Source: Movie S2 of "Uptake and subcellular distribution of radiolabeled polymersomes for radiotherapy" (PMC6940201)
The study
Polymersomes are small vesicles made of block copolymers (here polybutadiene and polyethylene oxide) that could carry alpha-emitting radionuclides to tumours. The authors use several kinds of microscopy on cultured cells to study how cells and polymersomes interact and where the particles are located over time.

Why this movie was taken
It is a short-interval live recording made to capture the immediate response of cells to added polymersomes. The cells are PNT2C2 (human prostate epithelial line) stably expressing CAAX-GFP (green), a marker of the plasma membrane. The polymersomes, about 80 nm in diameter and not radioactive as far as stated, are labelled with the lipophilic dye PKH26 (red) and were added at 1E11 per mL. Imaging was by high-speed spinning disk confocal microscopy, started several seconds after the addition. Single panel; a white arrow in the first frame points to one polymersome. The printed clock runs from 0 to 299 s over 300 frames, so about 1 s per frame. Scale bar 10 µm.

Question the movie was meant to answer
What do individual polymersomes do at and around the cell membrane in the first minutes after addition, and how does the membrane marker behave near them?

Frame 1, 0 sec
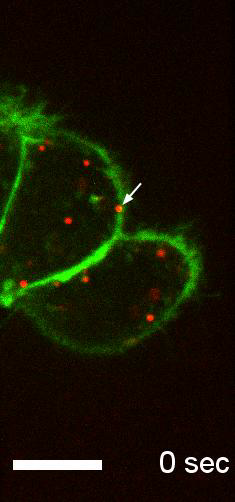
These are living prostate epithelial cells, and their plasma membrane is the surface an 80 nm polymersome must cross. CAAX-GFP is held by its lipid anchor in the membrane's inner leaflet, so it should follow the membrane into any pit, ruffle or vesicle the cell makes. PKH26 marks the polymersomes, though strictly it reports the dye, which can also form particles of its own that cells take up [PMC12087298]. In other cells, particles this size usually enter by endocytosis, through coated pits or macropinocytosis. The movie asks whether they bind, move along the membrane or enter, and whether the membrane responds locally.

At the start the cells look intact. Two neighbours share a contact that is brightest where their membranes lie together, the upper one also borders a third cell, fine protrusions fringe the upper free edge, and a small CAAX-GFP-positive body inside the upper cell is probably an endocytic or other internal membrane. The arrowed polymersome overlaps the upper cell's free membrane, just above the contact, with no obvious cup around it. Around twenty PKH26 spots already lie within the cell outlines, mostly without a clear CAAX-GFP rim. They suggest uptake within seconds, but one optical section cannot prove it. Most are about 0.4 to 0.8 µm across at half height. The smallest could be single polymersomes blurred by the optics; the larger ones may be clusters, loaded endosomes or spots slightly out of focus. Free polymersomes are not evident in the medium, perhaps because single ones are too dim or diffuse too fast.

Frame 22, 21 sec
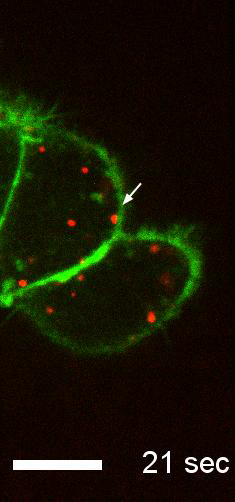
The arrowed polymersome has left its position over the upper cell's membrane and now sits against the cytoplasmic side, about 1.3 µm closer to the cell contact. Nearly all of this shift came in the first 10 s, after which it hovered near the membrane. A free 80 nm particle should diffuse many micrometres in that time, so this one is probably tethered or enclosed, perhaps in a new endocytic vesicle held by cortical actin. The CAAX-GFP line beside it shows no clear pit, cup or gap, and no rim follows it inward. Because most of the path runs along the membrane, sliding on a sloping surface could look like entry, and a small pit could escape detection.

Two PKH26 carriers join near the lower cell's free edge. A dim one sharpens beside a bright one from about 16 s and touches it by 20 s, and the joined body is elongated and roughly 1.6 times as bright, as expected if two carriers lie together. The other spots inside both cells mostly wander by less than about 1 µm, as confined cargo would. By contrast, at 14 s one spot in the medium appeared as a streak and was gone by 18 s, so free particles are sometimes visible, contrary to my first impression.

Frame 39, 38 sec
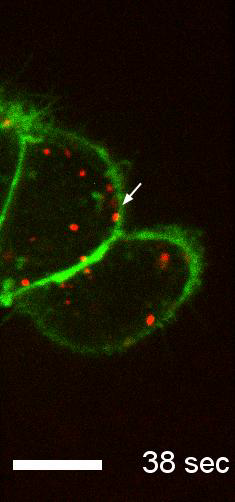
The arrowed polymersome stays held at the upper cell's membrane instead of moving deeper. Over 17 s it shifts only a few tenths of a micrometre, and its outer edge repeatedly overlaps the CAAX-GFP line. This supports tethering but weakens my earlier inference of a newly freed vesicle: it could equally be bound to the surface, in an unsealed pit or in a vesicle docked at the cortex. A second PKH26 spot behaves alike on the cell-cell contact, brightening on the CAAX-GFP line by about 24 s and staying within about half a micrometre there. CAAX-GFP shows no cup or enrichment at either site.

Other PKH26 spots are more mobile. One beneath the membrane, above the arrowed particle, sharpens from a haze, and one in the lower cell fades, both probably by moving in depth. Under the lower cell's free edge, two spots draw close, then one brighter spot with a dim neighbour lies deeper; fusion of endosomes is possible, but so is crossing at different depths.

From about 30 s the upper cell extends a thin, curved protrusion. It carries no visible PKH26, so it need not be a response to particles.

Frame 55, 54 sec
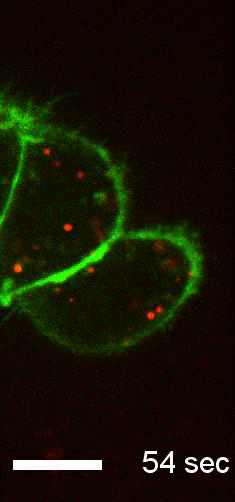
The arrowed polymersome, or the compartment holding it, has broken free of its tether at the upper cell's membrane. From about 43 s it draws away from the CAAX-GFP line, covering roughly 1.5 µm inward and along the contact by 46–49 s, then blurs into haze, most likely leaving the focal plane. This favours an endocytic vesicle or an already loaded endosome over a surface-bound particle. Motors could pull it, but so short a path cannot exclude confined diffusion. CAAX-GFP still shows no cup, gap or accompanying rim. The other PKH26 spot, on the contact, slides about 1 µm along the CAAX-GFP line and dims from about 49 s without visibly leaving it.

The joined carriers near the lower cell's free edge come apart after about 30 s. Their body stays slightly elongated, turns, lengthens from 48 s and resolves into two by 51 s. Since two carriers were seen to meet there at 20 s, temporary attachment or confinement together explains this better than division of one endosome. The bright spot and dim neighbour I considered for fusion stay distinct, drift apart and fade, so that idea weakens. The upper cell's thin protrusion is no longer visible, having retracted or left the section.

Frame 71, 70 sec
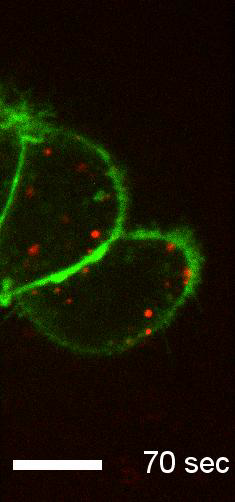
The compartment probably carrying the arrowed polymersome stays inside the upper cell, near the cell contact. Its haze lingers there, tightens from about 65 s and is a compact spot by 70 s. This supports a shift in depth rather than dye loss, though its identity across the blur is inferred. The bright spot deeper in that cell does the reverse, dimming abruptly between 67 and 70 s.

Near the inner end of the contact, another PKH26 spot overlaps CAAX-GFP signal until 57 s, then loses that overlap and covers nearly 2 µm in 5 s before slowing. Cargo may have left a CAAX-GFP-positive endosome, or merely passed over one; the burst suggests motor transport but does not prove it.

In the lower cell, the paired spots touch at 59 s, then separate to about 2 µm, one ending beside the free membrane. Two independent carriers now look likelier than endosome division. PKH26 also brightens along this cell's outer cortex, without a matching CAAX-GFP cup, so surface binding and cortical endosomes both remain possible.

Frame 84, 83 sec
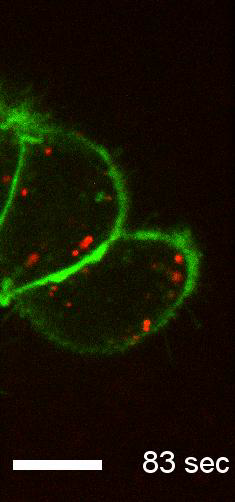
Polymersome-loaded compartments are now gathering near the cells' cortices, a pattern that suggests endosomes meeting and docking. In the lower cell, the PKH26 pair stays about 2 µm apart until 74 s. The deeper carrier then moves toward the one at the membrane, which itself shifts inward after 81 s, and they touch as a two-lobed body. Fusion, brief "kissing" or overlap in depth would all look like this so far.

In the upper cell, a second spot brightens and closes up against the presumed arrowed compartment, while a third, probably the one held on the CAAX-GFP contact line since about 24 s, shifts clear of that line after nearly a minute. All three line up along the contact, perhaps on shared cortical actin or microtubules.

At the lower cell's outer cortex, one PKH26 spot withdraws about 1 µm from the CAAX-GFP band from roughly 74 s, while its neighbour slides along the band's inner face. This now favours cortical endosomes over surface binding, though the sloping membrane leaves some doubt. CAAX-GFP still forms no visible cup, and no rim follows the cargo.

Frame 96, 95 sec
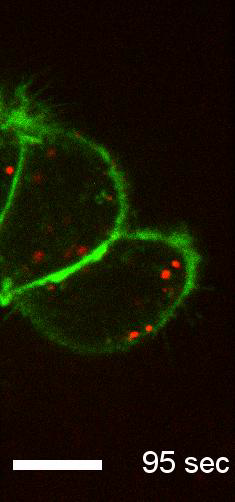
The two touching polymersome carriers in the lower cell have separated, so they did not fuse stably; brief contact or overlap in depth now fits better. A gap opens between them by 87 s while a third PKH26 spot sharpens at the membrane. The middle carrier then approaches this new neighbour and reaches it by 93 s. Such partner switching suggests independent endosomes mingling beneath the cortex, though passing at different depths remains possible.

Near this cell's outer edge, the inner carrier drifts about 1.2 µm farther from CAAX-GFP over 12 s. This is slower than the earlier burst and could be pausing motor transport or confined drift. With continued separation from the membrane, endosomal cargo gains support over surface binding.

The upper cell's row along the contact disperses: two spots blur by 87 s, and the third fades by 93 s, probably leaving focus separately. That weakens shared docking and makes the arrowed compartment's identity uncertain. CAAX-GFP still shows no cup or following rim.

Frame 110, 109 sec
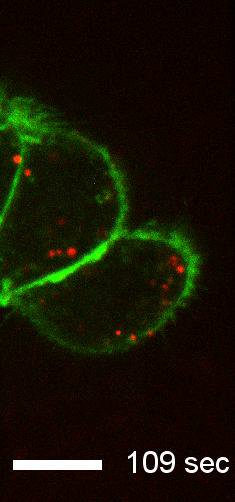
Polymersome-loaded compartments are moving in both directions beneath the membrane rather than only inward. At the lower cell's outer cortex, the carrier I described as drifting inward moves back about 1.7 µm toward the CAAX-GFP band and blurs, so one-way inward transport now looks unlikely. Two-way motor movement or wandering in a loose cortical meshwork fits better.

At the same cell's other free edge, the PKH26 body reported as two carriers meeting separates again. A small spot appears beside the larger one at 102 s, then draws steadily away to nearly 1.8 µm. It could have budded from an endosome, but the earlier contact makes touching carriers parting likelier.

The upper cell's row along the contact re-forms by 102 s and still holds three spots, restoring some support for shared cortical tracks. Farther up, PKH26 spots on either side of another contact approach it without visibly crossing. No CAAX-GFP cup accompanies any of this.

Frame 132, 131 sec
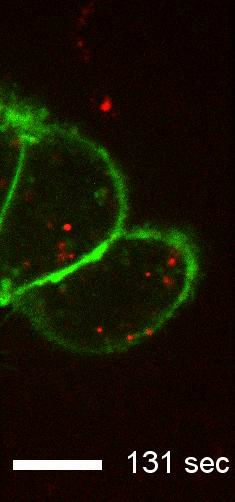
Small polymersome carriers in the lower cell are now leaving larger ones that stay at the cortex. Near its lower free edge, the carrier that parted from the larger PKH26 body creeps until about 120 s, then travels roughly 1.5 µm in 10 s, widening the gap to more than 3 µm while its partner stays on the CAAX-GFP line. From about 124 s, another small spot leaves the outer cortical cluster, moving some 1.6 µm inward in 7 s. Such runs favour motor-driven endosomes, probably with pauses, although diffusion could do this too. Without visible splitting, budding remains a guess.

In the upper cell, the row along the contact scatters again, so a stable shared track looks unlikely. A carrier farther from the contact, dim and nearly still at the start of this interval, brightens between 117 and 124 s and drifts about 1 µm, so it has probably risen into focus rather than run there from the row.

Outside, PKH26 particles flash by from 116 s, and several dots are present at 131 s. They are probably freely diffusing clusters, and a row of dots may be one particle caught repeatedly as it moves. None visibly binds, and CAAX-GFP shows no local response.

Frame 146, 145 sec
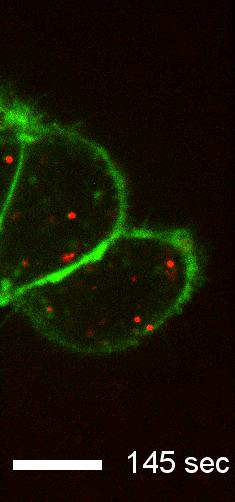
Polymersome carriers are pulling away from the cells' edges one at a time, while close neighbours stay put. In the lower cell, the larger PKH26 body I described as staying at the membrane now leaves too. It barely shifts until about 136 s, then moves nearly 2 µm inward in 9 s, while its neighbour remains on the CAAX-GFP line. A fainter spot stays near its starting place, perhaps a separate particle. A lag followed by a steady run suggests release from a cortical tether and then motor pulling, though confined diffusion is possible. CAAX-GFP shows no departing rim.

The reverse seems to happen at that cell's outer corner, where a PKH26 haze from beneath the cortex reaches the CAAX-GFP band by about 140 s and stays there. It is probably a carrier moving outward while out of focus.

The small carrier from the outer cluster continues inward about 1.6 µm, at half its earlier speed and dimming. In the upper cell, the bright carrier moves 1.3 µm farther from the contact, whereas the row there has condensed into an elongated cluster. Its lobes remain distinguishable, so clustering is likelier than fusion.

The particles in the medium are gone by 133 s and another flashes by at 138 s, supporting free diffusion without capture.

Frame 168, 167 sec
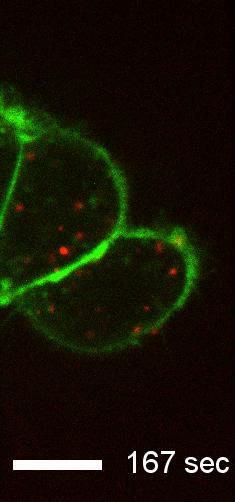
Polymersome carriers are again shuttling both ways at the cortex. In the lower cell, the body I read as released and pulled inward holds still until about 156 s, then moves roughly 1 µm back to the CAAX-GFP line. Its earlier run was therefore not committed inward transport; two-way motor movement or loose confinement fits better.

In the upper cell, the cluster by the contact resolves into a bright carrier and a small satellite. They part at 152 s, touch at 156 s, part at 159 s and touch again at about 166 s, so they neither fuse stably nor truly separate; a loose tether or a shared pocket of cytoskeleton could hold them. A different carrier, just over 2 µm away, rises as a haze from 165 s and is becoming distinct. The other bright carrier dims abruptly after 160 s, probably leaving focus.

At the lower cell's outer corner, the PKH26 haze on the membrane sharpens over a brighter patch of CAAX-GFP by 167 s. A membrane fold holding particles could explain this, as could an endosome behind a ruffle; no cup is resolved. Particles flash through the medium at 163 s, again without visible capture.

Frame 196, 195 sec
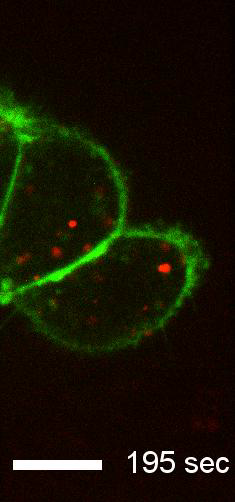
A polymersome carrier leaves the lower cell's plasma membrane, moves inward and joins another, the clearest inward departure so far. The PKH26 spot over the CAAX-GFP patch at the outer corner slips to the patch's inner edge at 169–170 s, then travels on until it has covered nearly 3 µm by 178 s. Its path stays unbroken, so the patch had held cargo or covered cargo docked beneath it. CAAX-GFP drops to cytoplasmic background around the spot once it is clear, so no membrane coat visibly follows. Since this carrier was probably a subcortical one that had drifted out to the corner, docking and return fits better than first entry.

By about 178 s it touches the carrier beside the membrane and stays with it through 195 s. The pair turns from upright to sideways without separating, so physical attachment is likelier than overlap in depth. In other cells, endosomes collide in brief contacts or go on to fuse [PMC10397212]; here fusion is unproven.

The membrane at the corner then spreads into a ragged fringe, probably an actin-driven ruffle. A cluster just outside at 172 s is gone by 176 s without visible capture.

In the upper cell, one carrier sharpens by 172 s, drifts under 1 µm and then hardly moves, suggesting tethering; its neighbour dims, probably by leaving focus.

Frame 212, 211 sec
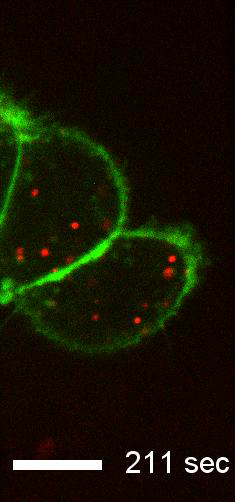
The joined polymersome carriers in the lower cell have come apart, so they were attached for a time without fusing stably. The two PKH26 lobes lie side by side until 203 s, look like one round body at 206 s, stand upright at 208 s and are about 1.5 µm apart at 211 s. The round stage was probably one carrier passing over the other in depth. Contact lasted about 30 s, as it did for the pair near the free edge between 20 and 51 s, which fits transient tethering or shared confinement.

Elsewhere, one bright carrier in the upper cell barely moves, supporting local tethering, while its neighbour shifts about 1.3 µm away, dimming and sharpening as if crossing depth. Near the lower cell's free edge, another spot appears by 198 s and then stays put, probably having entered focus.

Inside the lower cell, near the inner end of the contact, PKH26 briefly overlaps or adjoins a CAAX-GFP-positive body, but is gone by 211 s. Endosomal contact is possible; chance passage is not excluded.

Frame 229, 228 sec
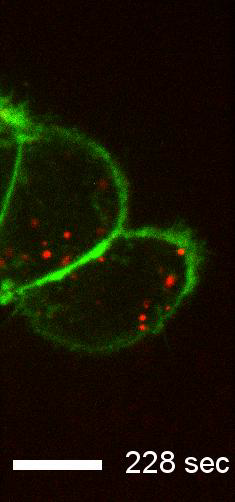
The polymersome pair that came apart in the lower cell is now clearly two independent carriers. One moves about 1 µm to the CAAX-GFP line by 214 s and then stays put, as if tethered at the cortex. The other lingers within about 1 µm, so their gap grows to 3.3 µm. Near the free edge, two small carriers hold about 1 µm apart until 225 s, then overlap by 228 s; after so many temporary contacts, fusion would be premature. A bright spot also sharpens beside the membrane there, probably from the earlier haze.

On the lower cell's side of the contact, PKH26 appears from 222 s and becomes distinct by 228 s. Cargo may be leaving the membrane or rising into focus; no transfer between cells is visible.

Outside, PKH26 haze overlaps the lower cell's outer membrane at 220 s, lies roughly 2 µm away at 222 s and is gone by 225 s. That fits a passing cluster that was not captured. CAAX-GFP shows no local cup, so contact alone need not trigger visible uptake.

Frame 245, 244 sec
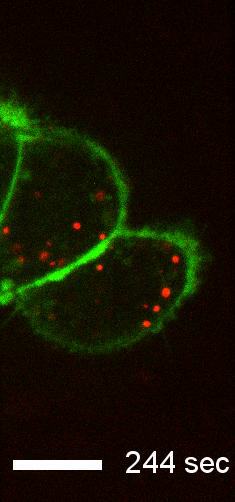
Polymersome carriers are now moving along and beneath the lower cell's cortex in a loose convoy. The large PKH26 carrier shifts about 1.4 µm along the cortex, while a smaller one travels nearly 2 µm toward it, shrinking their gap from 5 to 2 µm. Shared cytoskeletal tracks could guide this, but separate random movements are not excluded. The carrier I called tethered at the outer corner holds until about 236 s, then moves some 1 µm inward, so any tether was temporary. The small carriers that overlapped leave only a dim spot, with no evidence of fusion.

At the contact, the spot on the lower cell's side moves over 1 µm clear of CAAX-GFP by 236–239 s, supporting cytoplasmic cargo. Meanwhile, another spot sharpens on the upper cell's side and settles beside the membrane. Both remain visible, so nothing suggests transfer between cells. Deeper in the upper cell, one carrier runs about 1.5 µm after 233 s; its neighbour stays put, then dims. CAAX-GFP shows no cup or following rim.

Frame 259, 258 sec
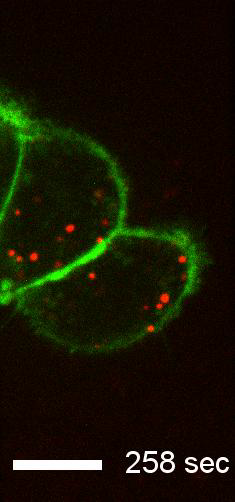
Two polymersome carriers in the lower cell now move as if linked, strengthening the convoy idea. The large carrier closes its gap to the smaller one from about 2 to 1.2 µm by 249 s. Both then shift together, about 0.4 µm one way by 253 s and slightly back by 258 s, while a small spot less than 2 µm away stays put. Whole-cell drift is therefore unlikely; a tether or shared patch of moving cortex could couple them. They stay distinct, so fusion is unsupported.

At the outer corner, the carrier that had moved inward returns about 0.8 µm toward the CAAX-GFP line, again showing reversible motion. Near the contact, the lower cell's carrier waits until 251 s, then jumps about 1 µm deeper in 2 s, dims and sharpens, probably a motor run or diffusion across depth. Its counterpart in the upper cell stays at the membrane, as if docked. CAAX-GFP still shows no cup.

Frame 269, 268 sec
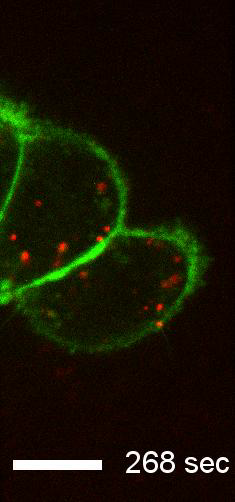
The linked-looking pair of polymersome carriers in the lower cell has come apart, so the convoy was temporary. They still touch at 260-261 s. The larger then travels about 1.8 µm along the cortex by 266 s while the smaller barely moves. The large PKH26 body blurs and lies as two dim lobes by 268 s. It may hold several particles or be separate carriers leaving focus; its splitting is unproven.

At the free edge, another carrier slides about 1 µm along the CAAX-GFP line by 265 s, then stops. Movement along the membrane's inner face or outer surface would look alike.

In the upper cell, one bright carrier moves about 2 µm toward the contact, mostly by 261 s, then slows almost to a halt. This run and stop suggests motor transport followed by capture at the cortex, though confined diffusion remains possible. A second spot sharpens beside the docked one, and both stay put. CAAX-GFP forms no cup at any of these sites.

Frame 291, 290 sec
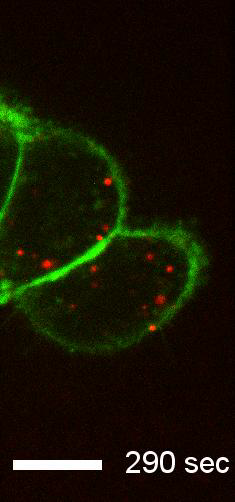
Polymersome carriers keep pausing, moving and regrouping beneath the cortex. In the lower cell, the two dim lobes of the large PKH26 body separate: by 275 s a bright one touches the smaller carrier, about 2 µm away, while a fainter one stays behind. Two carriers are therefore likelier than one splitting body. The new pair sits within about 1 to 1.7 µm, overlaps at 285–286 s and then parts. One lobe moves more than 1 µm outward from 287 s and fades to a haze at the CAAX-GFP line, while the other stays behind, dim and round. The carriers again met without fusing.

The lower cell's outer membrane also reshapes. From about 270 s its ruffled edge folds into a CAAX-GFP loop, roughly 1.5 µm deep and 2 µm long at 276 s, which flattens again by 290 s. It resembles the ruffles that precede macropinocytosis in other cells, but it is not seen to close and holds no visible PKH26.

In the upper cell, the carrier I read as captured at the cortex only paused. It holds until about 279 s, then travels some 2.6 µm to and along the contact, meeting a dim neighbour. The docked spot barely moves throughout, so its tether looks firmer. Another carrier sharpens and approaches the free membrane.

Outside, a PKH26 cluster lies near a thin protrusion of the lower cell at 272 s and is almost 4 µm farther away by 275 s, so it was not captured.

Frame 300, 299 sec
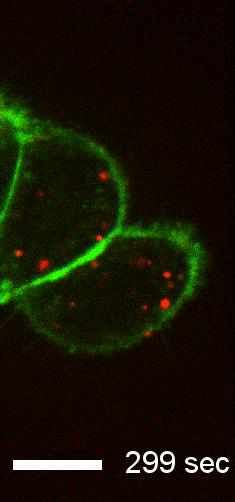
The polymersome carrier left behind in the lower cell after its pair parted stays alone near the cortex. This PKH26 body becomes round and bright by about 294 s and shifts roughly 0.6 µm toward the outer cortex without showing lobes. Its partner had already moved to the CAAX-GFP line and faded, so brightening on return to focus explains the single body better than fusion.

Nearby, a dimming carrier elongates around 296 s and resolves into two faint spots, either separating carriers or a divided endosome. The carrier at the free edge slides about 0.8 µm along CAAX-GFP and fades. In the upper cell, the docked spot still holds, while the carrier near the free membrane moves about 0.7 µm alongside it and blurs, without docking.

Over five minutes, the movie shows reversible, mostly subcortical motion that best fits endosomal cargo. No CAAX-GFP cup or rim was resolved around PKH26, and the one membrane loop held none, so the entry step itself remains unseen.

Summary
Living prostate epithelial cells present a CAAX-GFP-marked plasma membrane to PKH26-labelled polymersomes. In other cells, particles this size usually enter in endosomes, which the cytoskeleton moves and tethers. About twenty PKH26 spots already lay within the cell outlines at 0 s, and their number changed little. The arrowed polymersome overlapped the upper cell's membrane, shifted about 1.3 µm toward the cell contact by 21 s, hovered near the cortex, then moved inward from about 43 s and blurred, making its later identity uncertain.

From then on, carriers wandered, paused, sometimes ran 1–2 µm and often returned, as at 145–167 s in the lower cell. Most of the motion is random-looking: the distance covered grows as in diffusion at about 0.01 µm²/s, hundreds of times slower than a free 80 nm particle in water, with a few straight runs near 0.3 µm/s. Pairs touched and parted repeatedly; two stayed together for about 30 s (20–51 and 178–209 s), then separated. Particles flashed through the medium without visible capture. The membrane kept its overall outline, with local protrusions, a ragged fringe around 172–195 s and a folded loop around 270–286 s. Endosomal cargo fits best, with motors and tethers inferred.

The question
The movie answers this partly. PKH26 spots touch the membrane, linger beside it, slide along it and move away in either direction. The arrowed spot does this from 0 to 54 s. Another stays on the cell-cell contact from about 24 s, slides along it and leaves at about 80 s, its identity inferred through a dim phase. The clearest inward departure is at the lower cell's outer corner: a spot on a brighter CAAX-GFP patch at 167 s moves nearly 3 µm inward by 178 s. It had probably reached that patch from inside the cell as a haze by about 140 s, so it need not show entry.

CAAX-GFP shows no resolved cup, gap, lasting enrichment or departing rim around PKH26, and the loop at 270–286 s held none. Entry itself is not shown: the first frame already contains internal-looking spots, a single section cannot separate inside from a sloping surface, and small pits could escape detection. Nor is each spot demonstrably one polymersome, since PKH26 can form particles of its own [PMC12087298].

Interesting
First, many spots lie within the cells at 0 s, and no clear build-up follows. Uptake may be very fast, or some signal may be surface-bound or predate recording. Confidence in the spots is high, in rapid uptake low. Imaging before addition, z-stacks, cold incubation and an extracellular quencher would test it.

Second, carriers alternate between holding and moving, while one near the upper cell's contact barely moves from 244 to 299 s. Active diffusion, in which motors that link cytoskeletal filaments jostle endosomes in random directions [PMC10939199], could explain most of the motion, with occasional motor runs and cortical tethering; confidence is moderate. Fast three-dimensional tracking with nocodazole or latrunculin, plus Rab5 and Rab7 markers, would separate these from confined diffusion.

Third, carriers repeatedly meet without lasting fusion. Even the pair that looked single at 290 s had parted, one partner fading at the membrane. In other cells, early endosomes collide in brief contacts, some of which lead to fusion [PMC10397212]; passing at different depths is also possible. Confidence in temporary proximity is high, and no fusion was established. Two-colour polymersomes with a content-mixing reporter could test it.

